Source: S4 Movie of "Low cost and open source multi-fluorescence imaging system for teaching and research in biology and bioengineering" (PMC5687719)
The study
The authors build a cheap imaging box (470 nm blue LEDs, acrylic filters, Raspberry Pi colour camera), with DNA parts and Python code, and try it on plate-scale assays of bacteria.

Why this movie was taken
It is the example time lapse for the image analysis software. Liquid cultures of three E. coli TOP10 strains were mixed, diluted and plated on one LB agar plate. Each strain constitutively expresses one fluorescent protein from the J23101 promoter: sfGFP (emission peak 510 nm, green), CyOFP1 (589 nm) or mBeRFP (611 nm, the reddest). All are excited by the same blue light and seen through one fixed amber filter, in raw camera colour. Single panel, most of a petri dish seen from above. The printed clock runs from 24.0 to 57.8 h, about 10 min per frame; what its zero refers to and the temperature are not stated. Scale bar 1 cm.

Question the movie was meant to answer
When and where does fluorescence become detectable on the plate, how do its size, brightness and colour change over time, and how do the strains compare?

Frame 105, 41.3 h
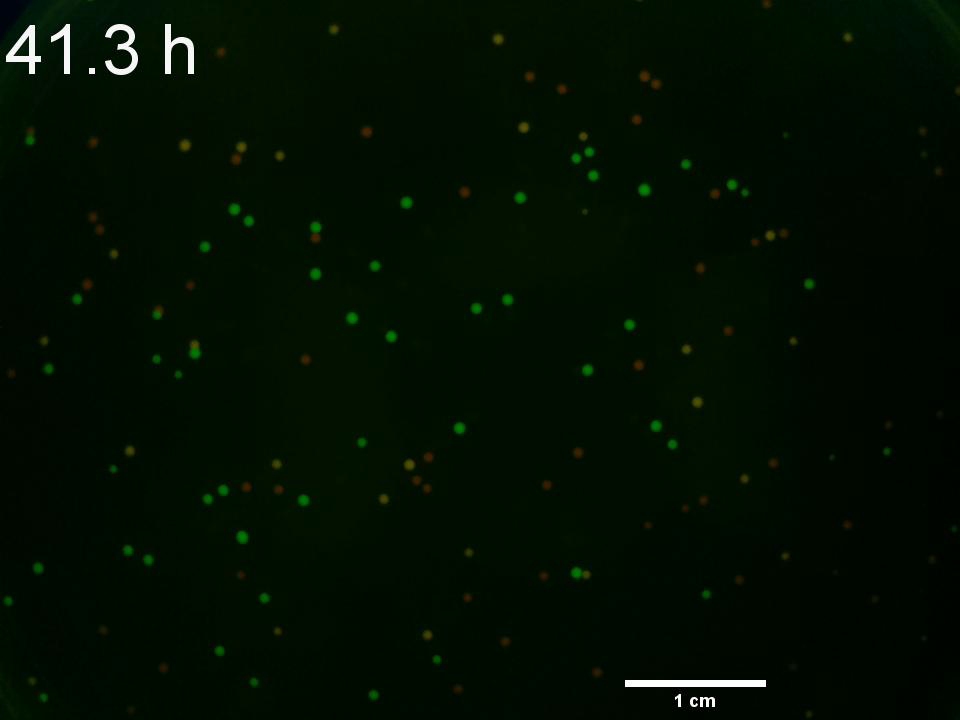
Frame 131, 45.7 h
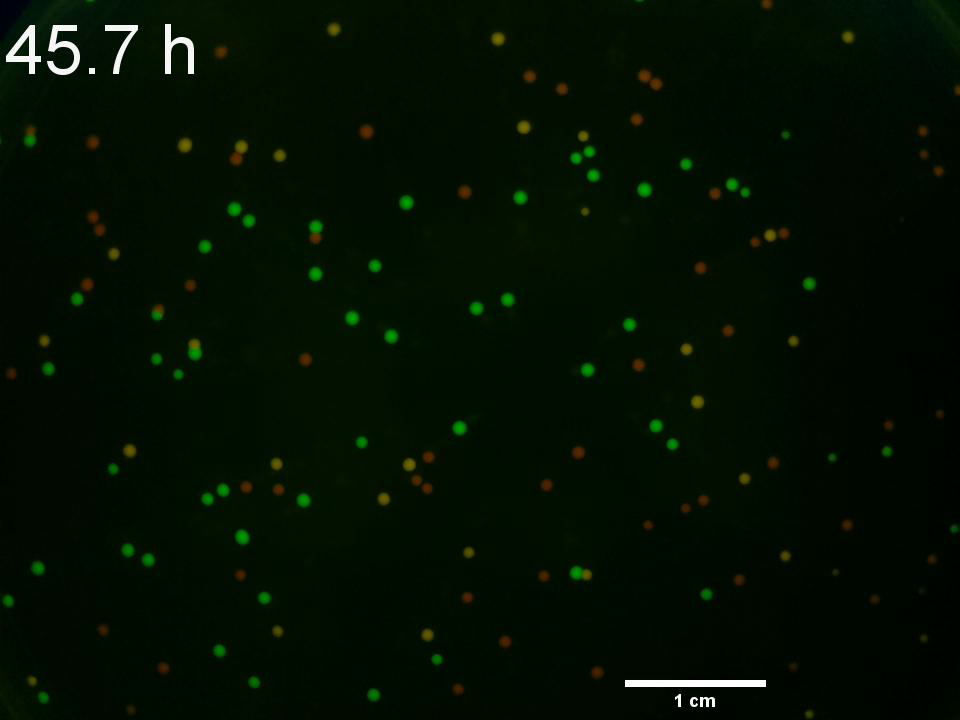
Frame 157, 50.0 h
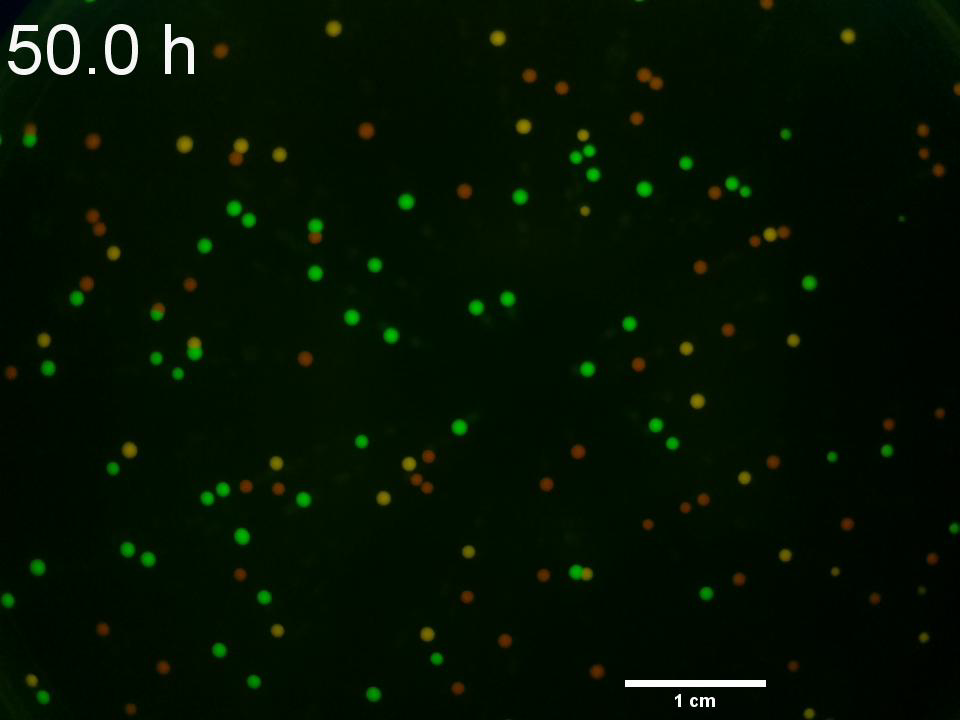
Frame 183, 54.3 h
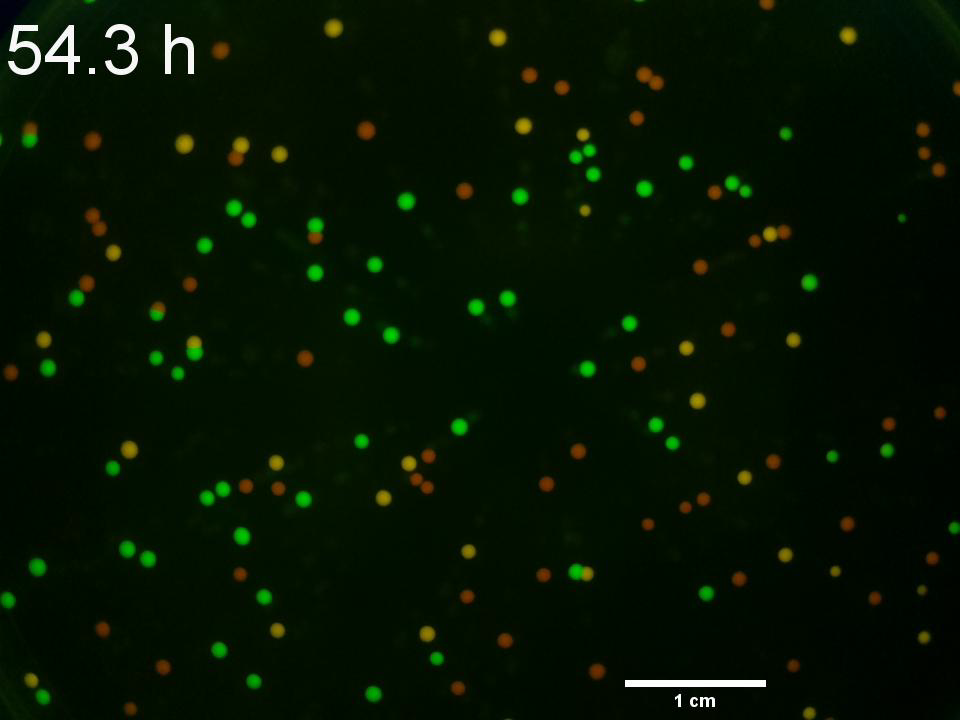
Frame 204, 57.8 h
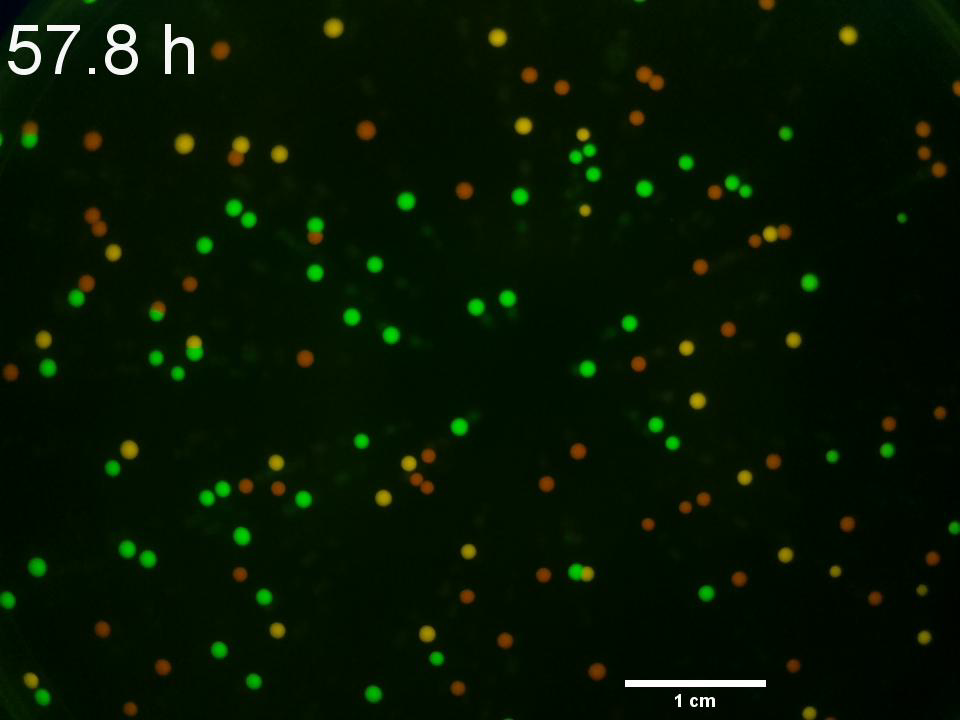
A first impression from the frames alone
Slowing of spread seems to follow a colony's age or surroundings, not the plate clock. Between 50.0 and 54.3 h established colonies of all three strains gained only about 0.08-0.10 mm in width, after gaining 0.13-0.16 mm at 41-46 h. In the same window the late sfGFP colony went from about 0.4 to 0.55 mm, close to the rate the older colonies had earlier, and about doubled its signal (notes). Inference: a plate-wide cause such as drying, cooling or a uniform fall in nutrients should have slowed both. Local depletion around older colonies, or an age- or size-dependent limit such as a starved interior, fits better. This sharpens the shared-nutrient reading: the depletion would have to be local. Caveats: this is one colony, close to the blur limit, and half-brightness width is affected by camera compression in the bright colonies.

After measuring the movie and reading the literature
Late colony does not rule out plate-wide slowing
One late bacterial colony seemed to keep spreading while older ones slowed, but once camera response is corrected its edge moved little faster than theirs, and across five late colonies on four plates the evidence is mixed: two slowed clearly earlier in life than others of their strain, so plate time cannot be ruled out as a cause.

A colony can stop spreading because it is old and starved inside, because its neighbourhood is used up, or because the whole plate has changed. The first reader argued from one late sfGFP colony in S4 that a plate-wide cause is unlikely.

The raw numbers hold: 0.425 to 0.553 mm at 50.0-54.3 h, while established colonies gained about 0.09-0.10 mm. They are fragile. After linearising the camera response the gains are 0.090 against 0.079-0.086 mm. An assumed blur correction pushes the other way, to 46-51 um/h, so its early speed is undecided. By 53.8-57.8 h it moves at 15 um/h, equal to same-strain colonies at that clock time and below those of its age (26; n=35).

What came out against a clean answer comes first. I found five late colonies on four plates. In the last window four of five spread more slowly than almost all same-strain colonies of equal age, but the S8 one does not. Three of five had been slow all their lives, so late founders may simply be poor growers. Corrected for each colony's own earlier speed, two of five slow clearly ahead of age-mates: S6 (ratio 0.25 against 0.68) and S5 (0.34 against 1.04). S4's sfGFP colony is borderline and the other two do not. Fixed-threshold width in S4 and relative flux gain on all five plates follow age, partly by geometry.

The best support for the clock does not rest on late colonies. In S4, with 96-98 colonies, half-maximum widening falls with clock time in all eight analysis variants, and age never has a significantly negative effect. Among the other plates S8 agrees, S6 is marginal, S5 and S7 are silent. Crowding slows spread on three of five plates (S4, S7, S8), so the surroundings half of the reader's suggestion survives. The S5 and S6 late colonies sit about 2 mm from older ones, so a shared local zone could explain them.

Seen: slower widening with plate time in S4, a crowding effect on three plates, and early slowing in two of five late colonies. Untested: nutrients, waste, temperature and drying. A dip and recovery in S5 keeps temperature open.

The paper plots per-colony logistic curves in Fig 5 and colour classes in Fig 6, with no early-late comparison. ColTapp (PMC7528005) already reports saturation depending on density and age. What remains is small: the reader's exclusion of the plate clock is not supported, and one late colony cannot decide it. Staggered plating at set distances with temperature logged would.

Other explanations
1. Age- or size-limited slowing (first reader). For: S4 fixed-threshold width falls with age in 3 of 3 strains (R2 0.89 age against 0.79 clock, sfGFP); relative flux gain has a negative age coefficient with interval below zero on 5 of 5 plates; S4 CyOFP1 raw quadratic fit favours age (0.54 against 0.44); two of five late colonies do not slow ahead of age-mates. Against: S4 regressions on half-maximum width; S5 and S6 late colonies. The first two 'for' measures decline with age partly through geometry. As sole cause 0.15.
2. Local depletion by neighbours. For: crowding on 3 of 5 plates; S5 and S6 late colonies are 2.4 and 2.1 mm from older ones, so their slowing may be local. This part of the reader's suggestion survives. Against: the isolated S4 sfGFP colony also ends at the clock-matched rate. As main cause 0.3.
3. Late founders are intrinsically slow or sick. For: slow throughout in 3 of 5. Against: S6 had climbed at about 23 um/h before falling to 6. Explains part of the age-mate deficit, 0.3; does not explain the S4 regression without late colonies.
4. Temperature or drying. S5 median widening goes 23, 12, 24 um/h (36-40, 48-52, 56-60 h), which simple depletion does not predict. 0.25.
5. Camera curve and blur: explain much of the apparent S4 excess, in opposite directions.
6. Repeated end frames: end-of-movie frame differences do not fall.

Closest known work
Nearest, opened: PMC7528005 (ColTapp, Sci Rep 2020). S. aureus time lapses: radial growth is linear, then saturates once competition begins; the deviation depends on local density and on colony age; it warns that some colonies may stop before late ones appear. Same: staggered colonies, crowding-dependent slowing. Left as new here: only a clock-, age- and size-matched look at five late E. coli colonies in these movies, with a mixed result.
Opened: PMC12106844 (Nat Commun 2025): well-separated E. coli colonies on minimal medium widen linearly to about 50 h while height slows from vertical depletion; argues against a starved interior alone slowing the edge, in other conditions.
Not opened, abstract only: PMC6411370, PMC9448356.

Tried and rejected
Fixed-threshold diameter as a spread measure: brightening moves the contour. Rank correlation of onset with 50-54 h rate in sfGFP: rho 0.49 raw but 0.10 linearised, so camera-dependent. Blur-inverted diameter: assumed sigma, used only as a bound. Statement in my first draft that S5 and S6 simply slow with their neighbours: narrowed after the slow-founder test. First extraction over all movies gave no output and was rewritten. Objects flagged late in S7, and the second ones in S5 and S6, were merged colonies, debris or ordinary colonies and were not used as late. Neighbour counts used one pixel scale, about 5% off for S5 and S6.

